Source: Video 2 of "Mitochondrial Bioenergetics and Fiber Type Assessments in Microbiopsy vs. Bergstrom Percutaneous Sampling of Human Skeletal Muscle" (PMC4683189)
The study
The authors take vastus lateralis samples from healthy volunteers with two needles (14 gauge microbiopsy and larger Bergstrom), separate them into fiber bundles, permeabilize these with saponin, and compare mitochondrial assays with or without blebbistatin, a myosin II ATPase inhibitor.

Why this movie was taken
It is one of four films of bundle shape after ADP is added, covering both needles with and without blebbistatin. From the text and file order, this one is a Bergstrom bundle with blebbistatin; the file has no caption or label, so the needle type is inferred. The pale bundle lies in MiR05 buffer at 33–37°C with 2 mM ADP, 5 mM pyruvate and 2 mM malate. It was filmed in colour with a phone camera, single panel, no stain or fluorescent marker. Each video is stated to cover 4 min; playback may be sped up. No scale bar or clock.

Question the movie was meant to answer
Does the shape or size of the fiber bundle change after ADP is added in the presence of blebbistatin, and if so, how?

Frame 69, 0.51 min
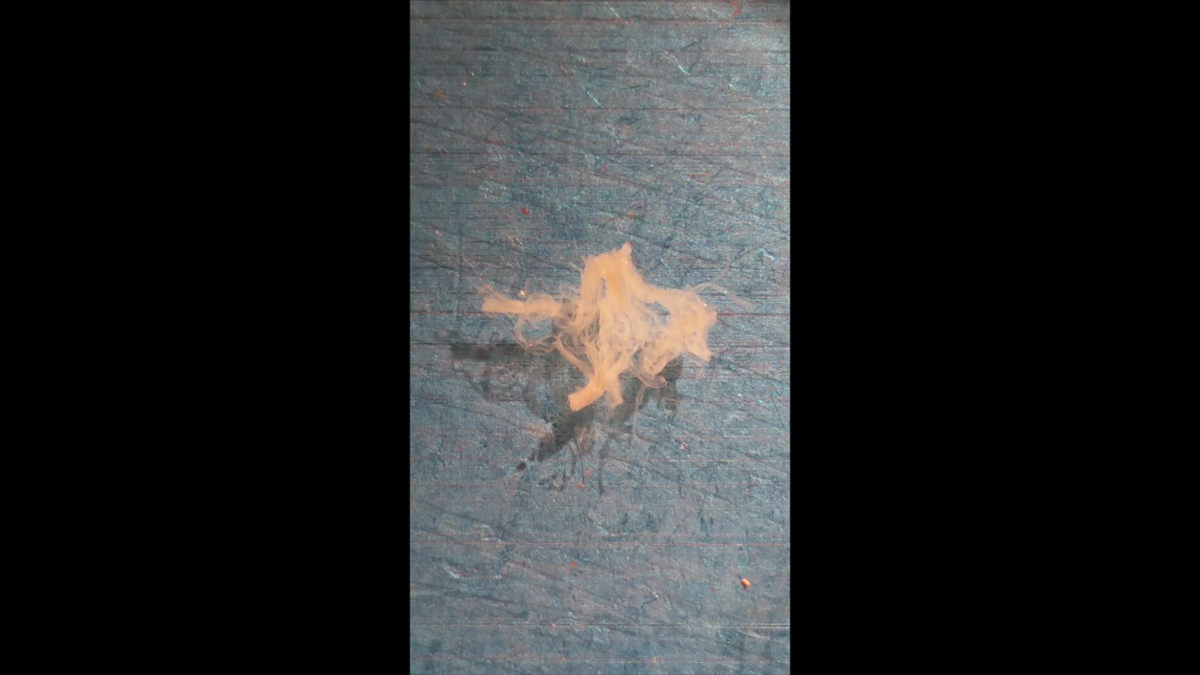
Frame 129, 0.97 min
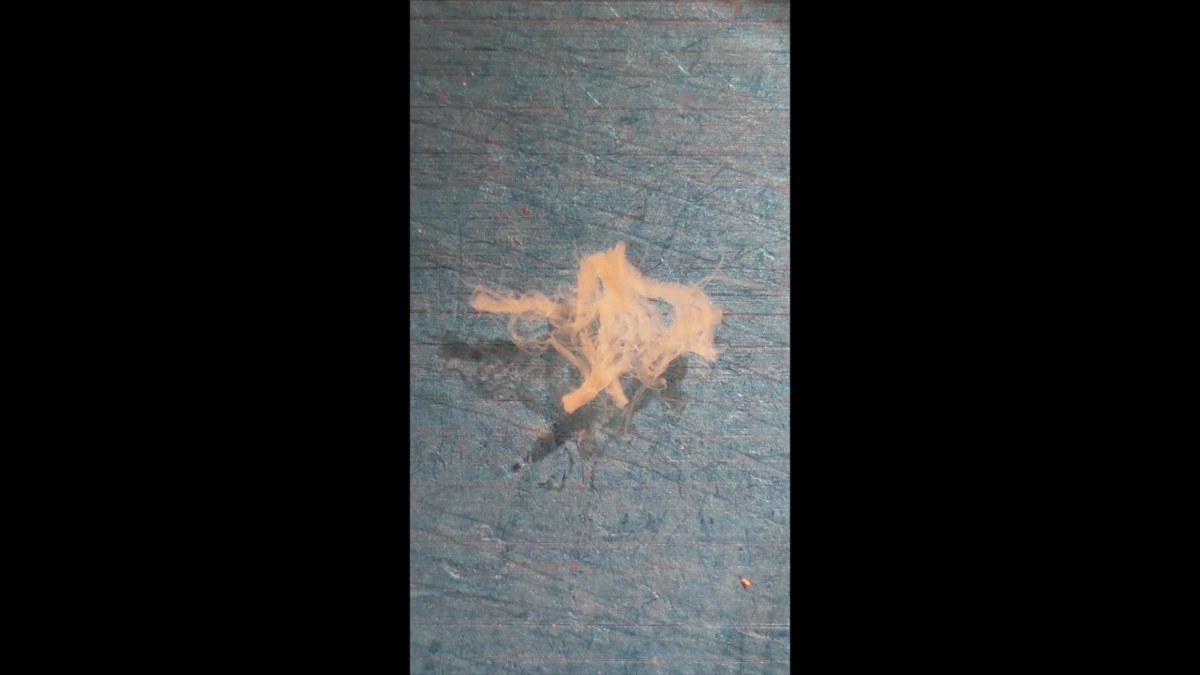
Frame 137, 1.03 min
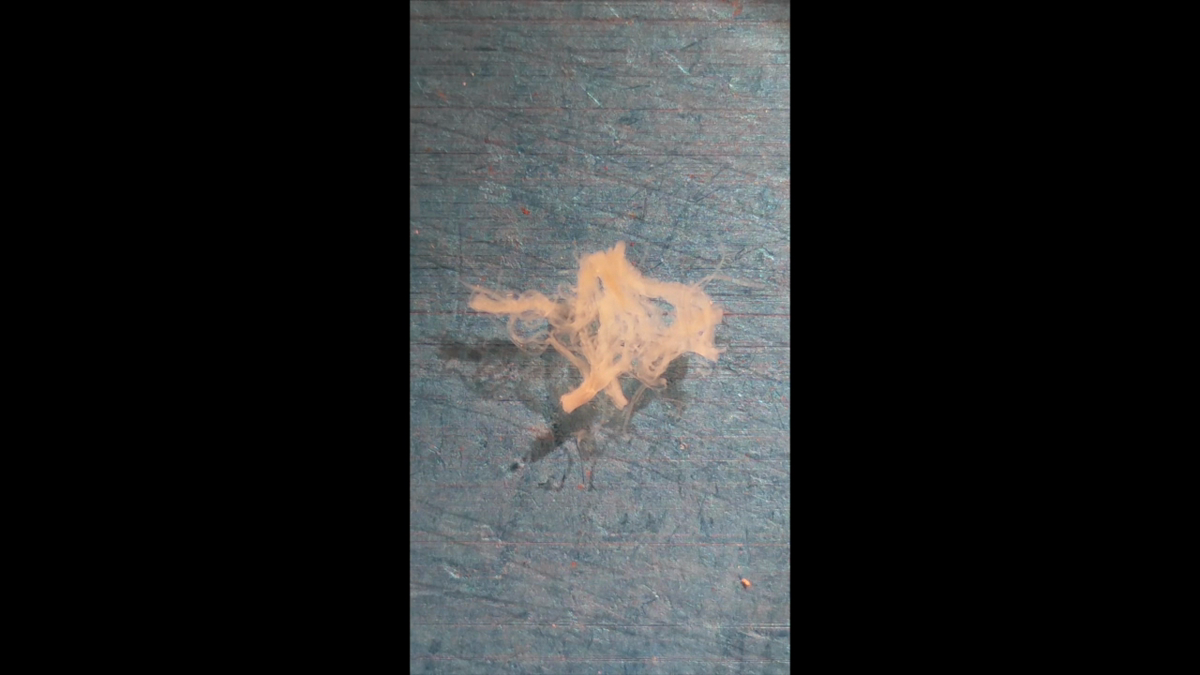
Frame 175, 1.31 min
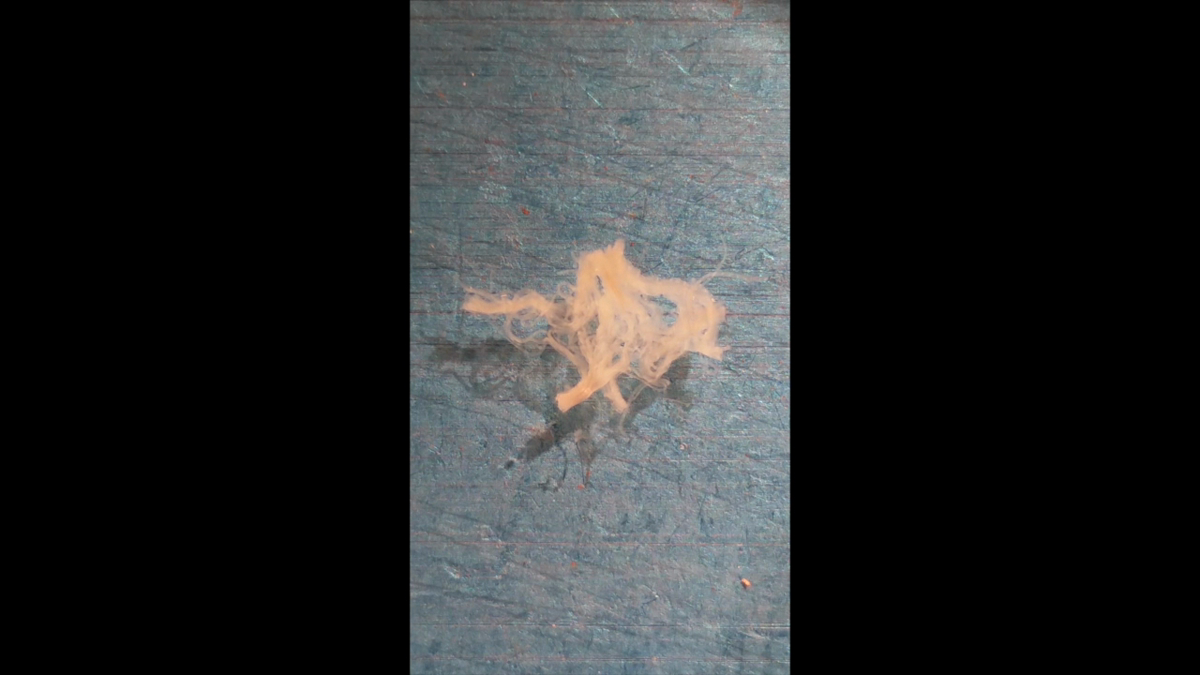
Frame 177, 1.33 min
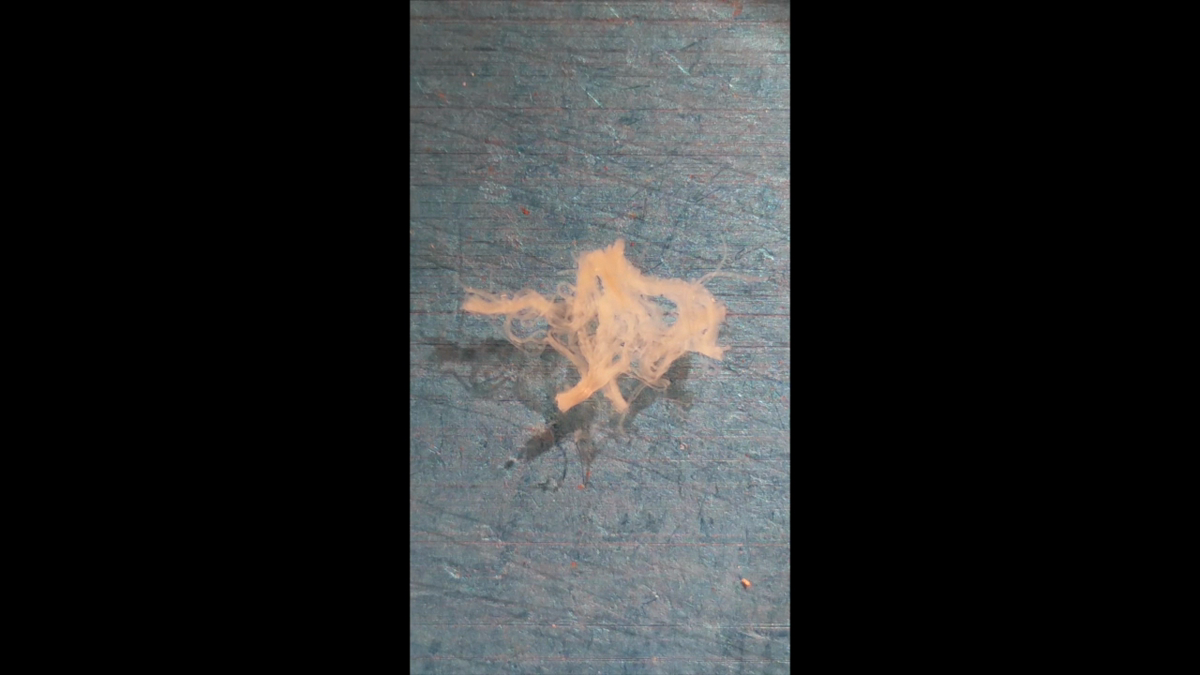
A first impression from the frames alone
Shortening followed by slow release: a possible indirect readout of newly made ATP. In the frames, the long strand shortens within about half a minute of the pipetting, then the whole bundle opens for minutes at a falling pace and passes its starting length and width. From established knowledge, skinned fibers without ATP sit in rigor, contract when MgATP is very low even without calcium, and relax as MgATP rises. My inference is that ADP enters, mitochondria and adenylate kinase begin to make ATP, traces of ATP allow a little cycling where blebbistatin is incomplete, and more ATP then detaches rigor heads so the fibers soften and spread. If so, the opening phase would carry information about ATP supply, which the notes treat as invisible. Flow and elastic recoil remain simpler explanations, and the bundle's nucleotide state before addition is unknown.

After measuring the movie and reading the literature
One blebbistatin-treated bundle shortens briefly, then its arms lengthen
In one of two films of blebbistatin-treated human muscle bundles, the main strand shortened by about a tenth for some 20 seconds after ADP was dripped on, then the bundle opened for minutes as its side arms lengthened, but the cause was not tested and nothing shows that newly made ATP was responsible.

No available film can test the ATP idea: there is no buffer-only drop, no block of ATP production and no direct ATP. The one possible check, repetition in the other blebbistatin movie, came out against it. What follows concerns one bundle, 1 of 4 movies and 1 of 2 with blebbistatin.

The paper uses this film to show that blebbistatin stops ADP contraction. The bundle still moves in two phases. After the pipette leaves, the strand from the upper lobes to the lower cut end shortens by 11%, mostly within about 20 s. The side arms shorten by a few percent. The floor is stable within about a pixel. The stump's shadow suggests little tilt, but only by eye.

The bundle then opens along a saturating curve, ending 19% wider than before the drop, with a time constant of 147 frames. The tracked main strand only returns to 97-98% of its frame-16 length, so that part of the first reader's claim fails. The lengthening is in the arms: 22-33% in the left arm, depending on method, with a 15% fall in its thickness, and clear gains in both right-arm segments. The lower stump behaves differently, becoming thinner without net lengthening, and paling tissue may exaggerate thinning at a fixed threshold. Constant volume is therefore not a general result.

The best reading, about even odds, is cross-bridge release from a partly shortened state. The pre-shortening is inferred from an ATP-free wash and filming soon after first exposure to 37 C. Recoil from handling and unfolding out of the focal plane remain open.

If it is release, the trigger is unknown. Blebbistatin entry and warming are at least as plausible as new ATP. The untreated Bergstrom bundle shrinks to about a third of its hull area with no release. The untreated microbiopsy extends and then shrinks. The blebbistatin microbiopsy shows no sustained opening. The supplement's caption for Video 1 says blebbistatin was present, against the main text; if true, that would weaken the reading further.

The paper reports no contraction with blebbistatin; Figure 1 gives stills only. The nearest opened work is the source itself, then PMC9737397 on ADP and low-calcium tension. The cited predecessor could not be opened. What remains is a modest, single-bundle correction to 'no contraction observed', with an untested mechanism.

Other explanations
Triggers, if release is right (they may overlap):
1. Blebbistatin entry and warming. For: start is about 5 s after first exposure to 37 C; authors state blebbistatin works better at 37 C. Against: unknown whether the bundle already held blebbistatin; same treatment in Video 4 gives no opening. About 0.3.
2. New ATP. For: ADP, substrates and phosphate present. Against: Videos 1 and 3 get ADP and show no late release; Video 4 gets ADP plus blebbistatin and does not open. About 0.12.
Alternatives to release:
3. Recoil or settling from handling or the drop. For: the drop visibly moves the bundle; only about three frames precede it; no buffer control. Against: final widths exceed frame 1 and the change lasts minutes; handling before frame 1 remains open. About 0.25.
4. Out-of-plane unfolding. For: the small stump doubles (23 -> 47 px) and seems to emerge from beneath; lobes fold over one another. Against: the stump-shadow gap looks constant and arms lengthen along visible segments. About 0.2, as a part or whole.
5. Osmotic swelling. Against: the left arm and stump become thinner. Below 0.1.
6. Camera or threshold artefact for the outline change: below 0.05; for the thinning it is not excluded.

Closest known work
Nearest opened: PMC4683189, the source. Same: ADP contraction without blebbistatin, looser bundles with it. Left as new: a brief shortening of the main strand and minutes of arm lengthening in one bundle filmed with blebbistatin. PMC9737397 (passages opened): MgADP raises tension at low calcium in permeabilized porcine heart strips; no blebbistatin, free shortening or lengthening. PMC5008834 and PMC7072990: search openings only, rigor fiber mechanics. Perry 2011, cited by the source as the predecessor, could not be opened (I tried PMC3863643, an id recalled from memory), so prior description there is not excluded. That ATP detaches rigor cross-bridges is established knowledge.

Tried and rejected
Tilt as main source of shortening: automatic shadow tracking failed; zoomed view by eye suggests little tilt, so weakened, not excluded. Drift or zoom: about 1 px. Frame 416-420 jump: exposure change. Constant volume as a general result: dropped, because it fits the left arm (1.33 x 0.85^2 = 0.96, or about 0.9 with the smaller tracked lengthening) but not the stump. Flow divergence: +27% main, -34% Video 1, background -2 to +5%; microbiopsy values are near background and not used. Video 4 outline width jumps as a fragment connects and disconnects, so not used for kinetics. Searches found no two-phase description.

